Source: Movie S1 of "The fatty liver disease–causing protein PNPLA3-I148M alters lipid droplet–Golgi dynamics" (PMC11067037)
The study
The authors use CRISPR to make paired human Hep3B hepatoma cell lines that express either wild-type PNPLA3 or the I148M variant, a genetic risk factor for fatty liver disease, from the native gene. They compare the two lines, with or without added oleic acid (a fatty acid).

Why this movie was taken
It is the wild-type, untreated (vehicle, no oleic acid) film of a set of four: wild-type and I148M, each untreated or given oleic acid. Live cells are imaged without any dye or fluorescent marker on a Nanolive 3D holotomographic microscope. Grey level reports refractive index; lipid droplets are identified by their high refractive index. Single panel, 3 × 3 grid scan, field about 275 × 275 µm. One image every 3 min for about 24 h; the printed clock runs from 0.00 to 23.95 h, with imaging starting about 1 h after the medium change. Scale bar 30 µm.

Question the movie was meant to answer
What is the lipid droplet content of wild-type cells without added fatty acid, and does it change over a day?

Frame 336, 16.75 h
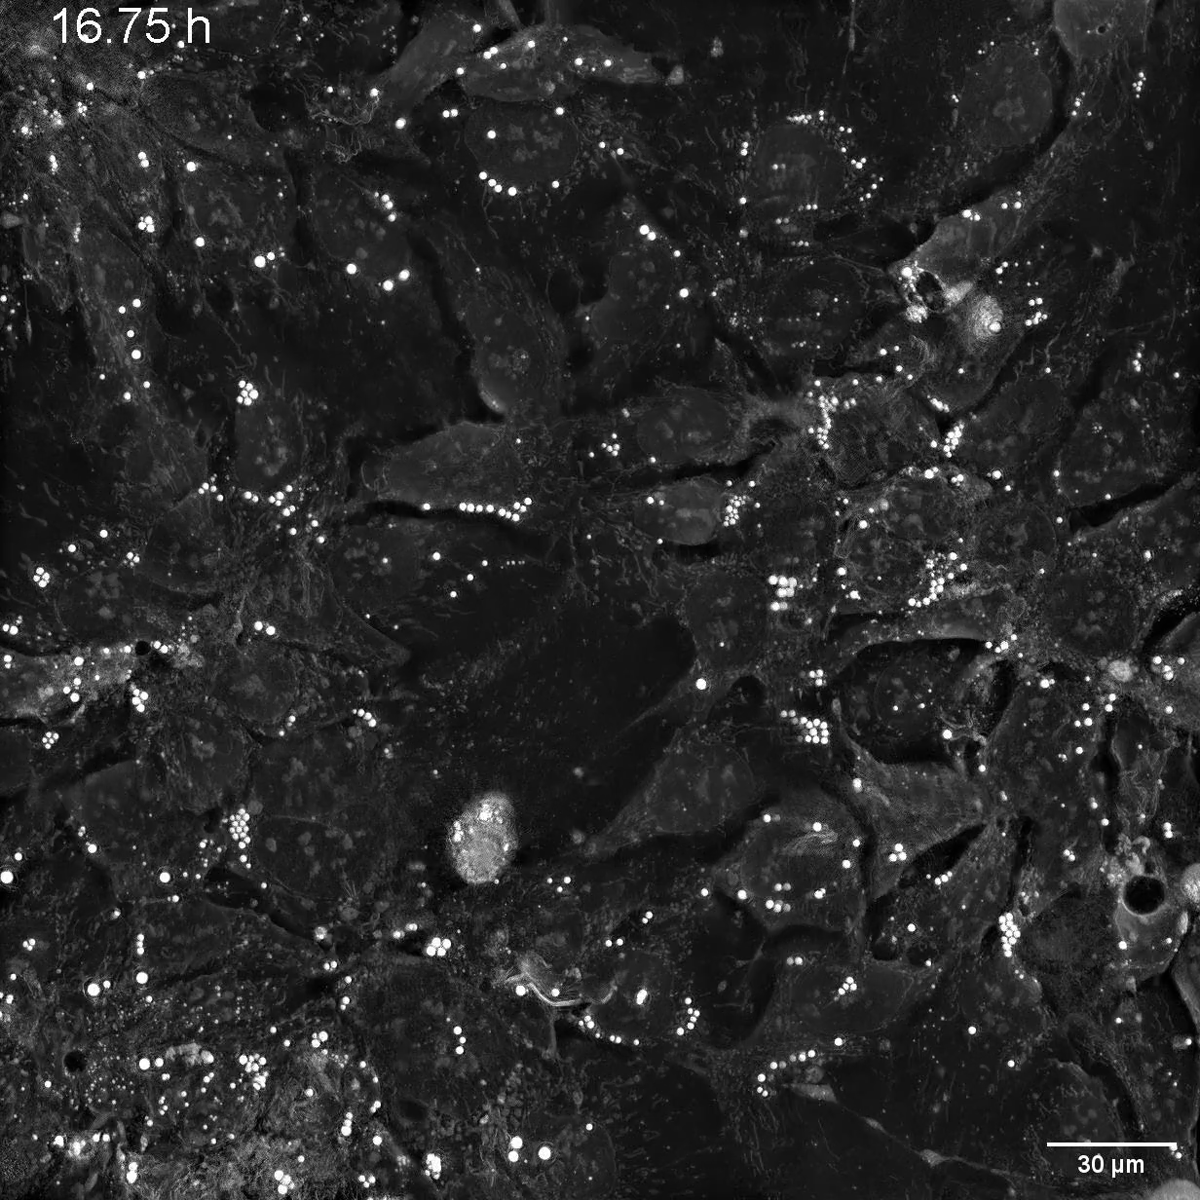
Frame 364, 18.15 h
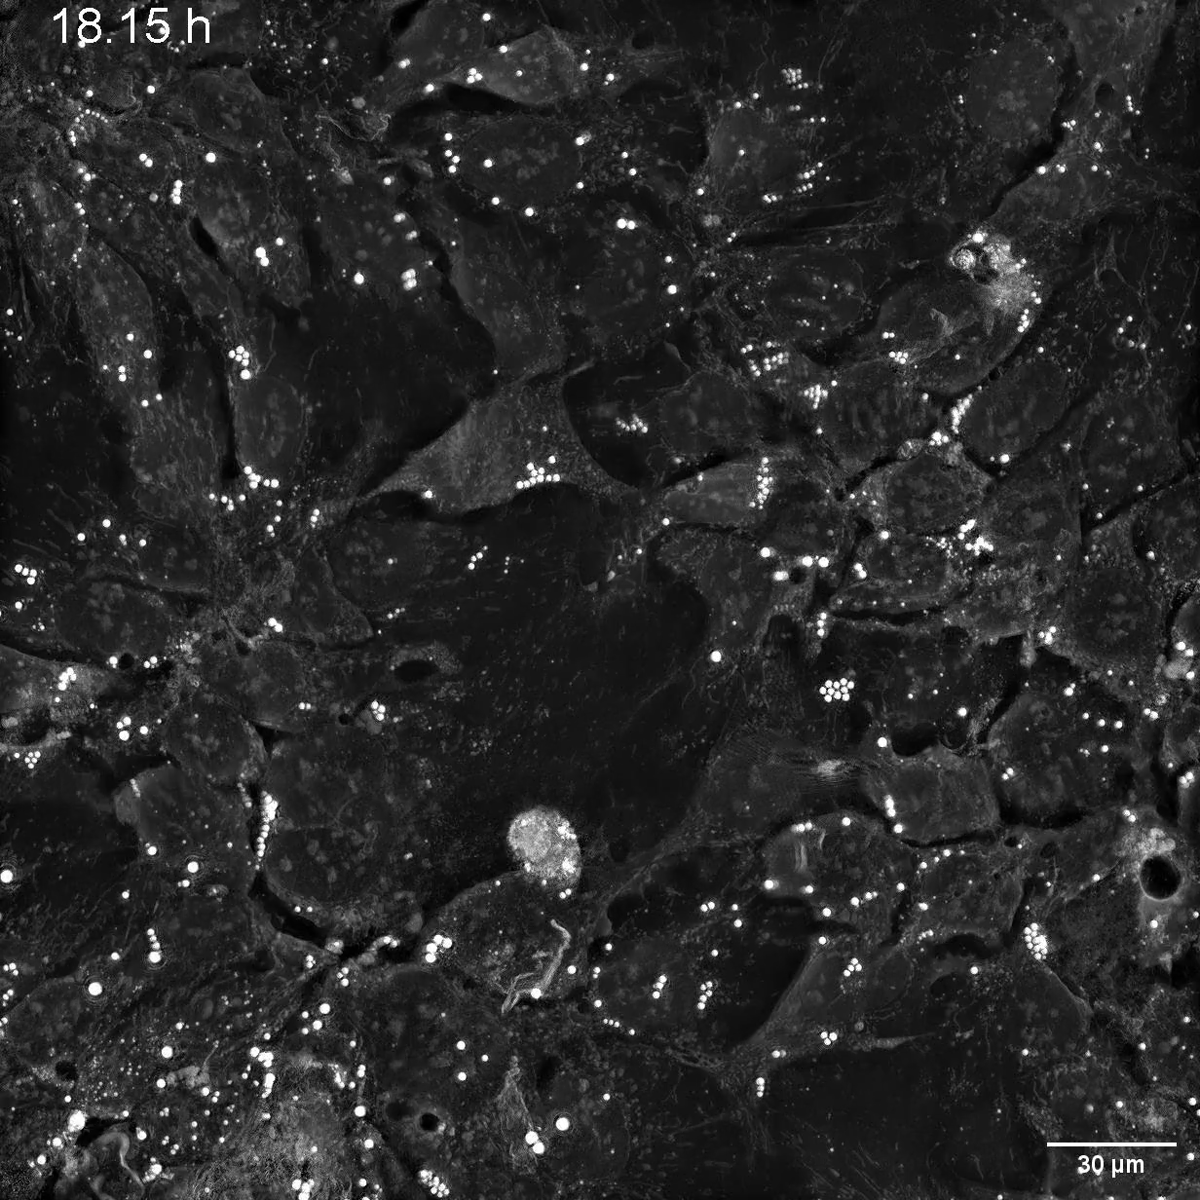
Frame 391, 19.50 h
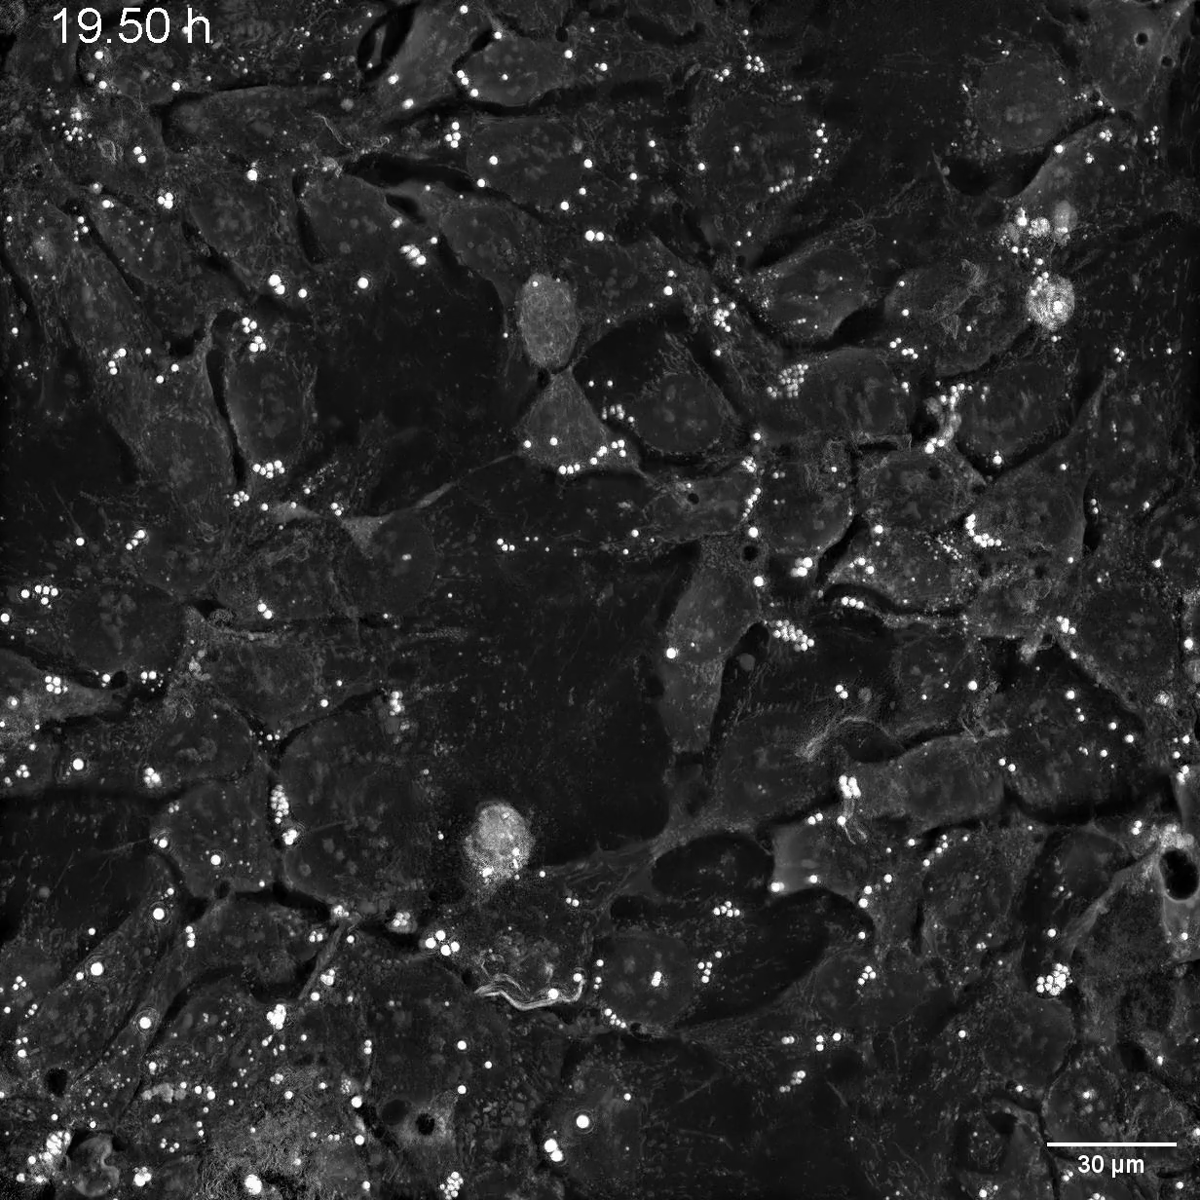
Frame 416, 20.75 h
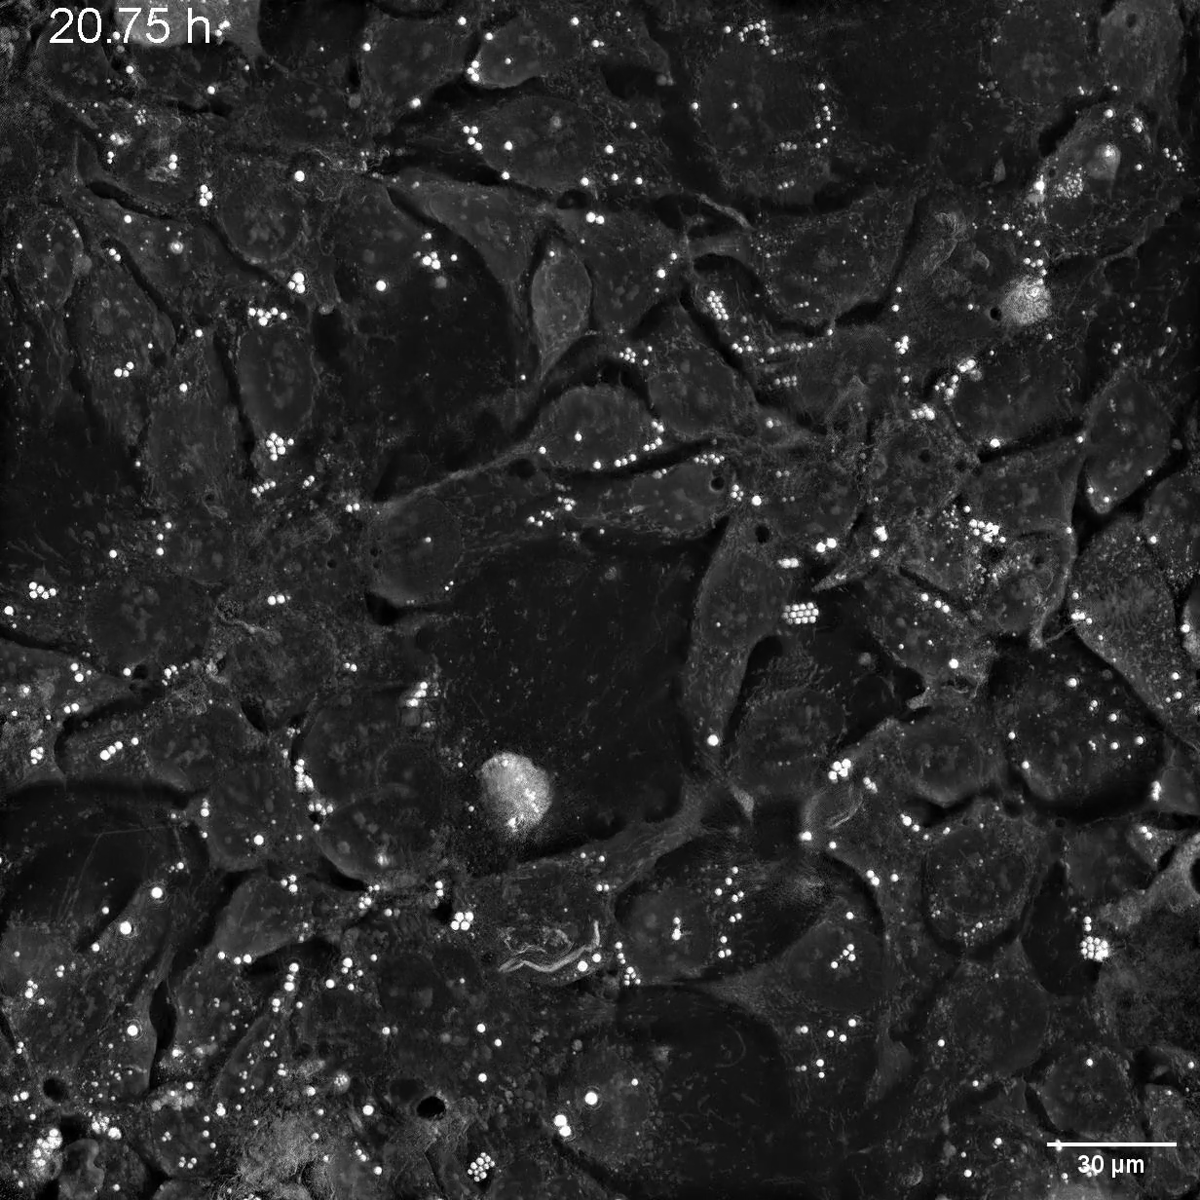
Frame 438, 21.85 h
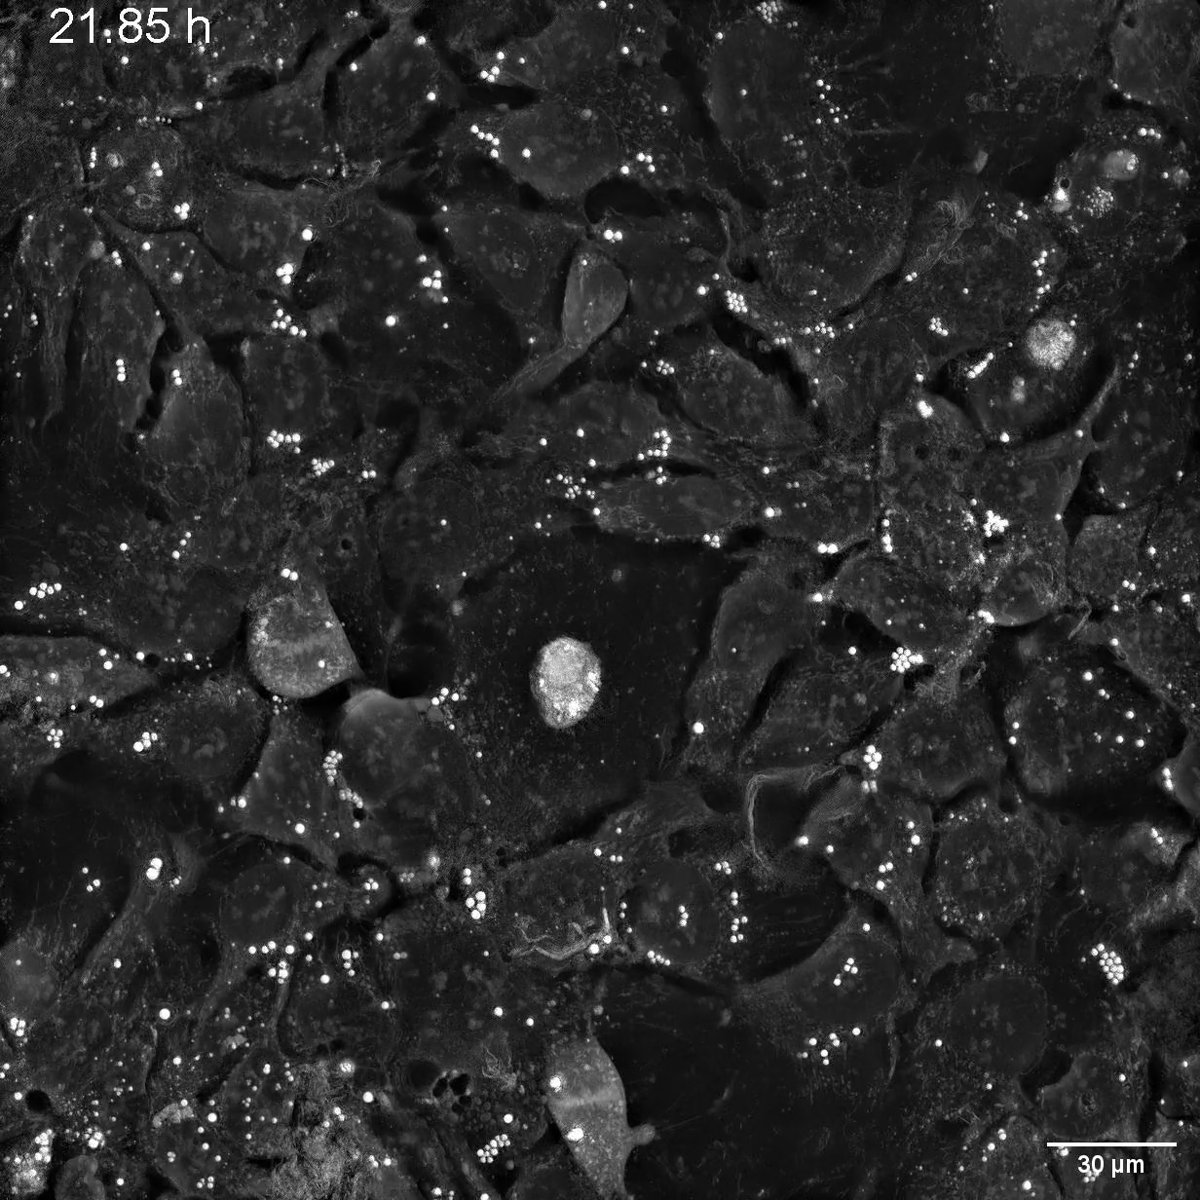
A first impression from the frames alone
Droplets clump on one side before cleavage and pass almost entirely to one sister. Seen: this mother's droplets bunch on one side while she rounds, and about ten end in the lower daughter with almost none in the other. Similar lopsided splits occur at about 2.8, 6.8 and 14.0 h, whereas those near 9.1 and 23.2 h are more even. The clump exists before furrowing, so droplet position relative to the division plane predicts inheritance. Inference: pre-mitotic clustering could turn chance geometry into large cell-to-cell differences in fat without any metabolic difference between sisters.

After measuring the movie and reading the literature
Clumped fat droplets often split unevenly at division
When these liver cancer cells divided, one sister got less than about a third of the visible fat droplets in 10 of 22 divisions, roughly what chance would give if droplets travel in clumps, and in the one pair followed for hours the difference persisted.

Two things must come first. The rule that droplet position foretells inheritance, which looked perfect in Movie S1, did not clearly repeat in the other three movies. And no test here shows that cells actively favour one sister.

The index event is real. About ten droplets gather at one edge before the cell rounds, stay together, and go to the lower daughter. I count 1 droplet against 11, and 18 against 403 bright pixels. The poor sister still shows only one to three small droplets 4.6 h later, so they were not merely hidden by rounding. This is one pair.

The reader's comparison cells mostly agree. The divisions at 2.8 and 14.0 h are lopsided, that at 6.8 h in droplet area only. The one at 9.1 h is even, and that at 23.2 h is even only in area. Across the four movies the poorer sister gets 30% or less of the counted droplets in 10 of 22 divisions: 5 of 9, 2 of 6, 3 of 6 and 0 of 1.

In Movie S1 the droplets' metaphase offset matches the later area split in 9 of 9 cells, by count in 7 of 9. In the others it matches in 8 of 13 (rho 0.43, p=0.14). Crowded droplets and rough outlines may weaken the match there, but I cannot show that. In six S1 cells measured before or early in rounding the sign agrees in all, two with negligible offset. None of this was blind.

The splits vary 3.5 times more than independent droplets would. Assigning whole clumps at random predicts 4.0, so clumping is enough, and no single division departs from that model at p<0.05, the index included (0.15). With only the brightest droplets counted, S1 exceeds it (p=0.008) and the pool nearly does (p=0.08). That leaves a regulated bias possible but unsupported.

The inference that clumping turns chance geometry into lasting differences in fat is therefore partly supported: the uneven start is seen, its persistence in one pair, its metabolic neutrality not at all. Genotype and oleic acid cannot be compared.

The source paper plots population means (Fig. 1) and droplet-Golgi contacts (Fig. 4); nothing found in text or supplement addresses division. The nearest paper I opened saw droplets rotate before mitosis by the same imaging. Noisy partitioning is an established idea, so this is a new case of a known kind. The deciding test is a blind 3D count of many sister pairs against clumps defined before mitosis.

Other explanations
1. Independent binomial partition. Against: excess variance 3.5-4.7 at all settings; 7 of 22 divisions at p<0.05. For: 15 of 22 are compatible with it. About 5% as the whole account.
2. Active asymmetric inheritance, e.g. droplets held at one pole. For: strict-setting excess in S1 (p=0.008). Against: clump model fits at two of three settings; even splits occur (7:7, 19:18, 17:15). No centrosome or fate marker, so untested directly. About 10%.
3. Projection, saturation or neighbours' droplets. For: thick rounded cells, crowding, weaker position match in the droplet-rich movies. Against: index sisters still differ at frame 480. Cannot explain the index; may distort others. About 10% as the main cause of the pooled excess.
4. Unequal sister size. Index ROI areas 3760 vs 5947 px against a 22-fold bright-area difference; a small part at most.

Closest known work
Nearest opened: PMC6922317 (by keyword), holotomography of dividing mouse ES cells with lipid droplets rotating before mitosis. Same label-free imaging; passages read do not compare droplets between sisters. Left as new: per-sister droplet counts in hepatoma cells (22 divisions), their excess over binomial, and a clump model that accounts for it at two of three settings.
PMC5407891 (opened by keyword): 3T3-L1 cells with droplets filmed dividing; passages read give no counts per daughter.
Abstracts only: PMC3511357 and PMC6599024, stochastic partitioning as a source of heterogeneity; PMC12706016 and PMC8836802, unequal mitochondria and lysosomes tied to fate, which is not shown here.
Memory only: Herms et al. 2013 on droplet heterogeneity; a check did not find it.

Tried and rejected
The automatic mitosis detector also caught dead floating cells, so divisions were confirmed by eye. Excluded: a dying cell (S2 near frame 393), a rounded cell not seen to divide (S2 near 461), edge divisions, and sisters overlapped by neighbours' droplets (S2 frame 177, S4 frame 299). A low spot threshold counted cytoplasmic texture and was replaced. General prediction by metaphase position was tested in the other movies and not established. Active asymmetry was not established. Genotype and oleic-acid comparison dropped as underpowered.

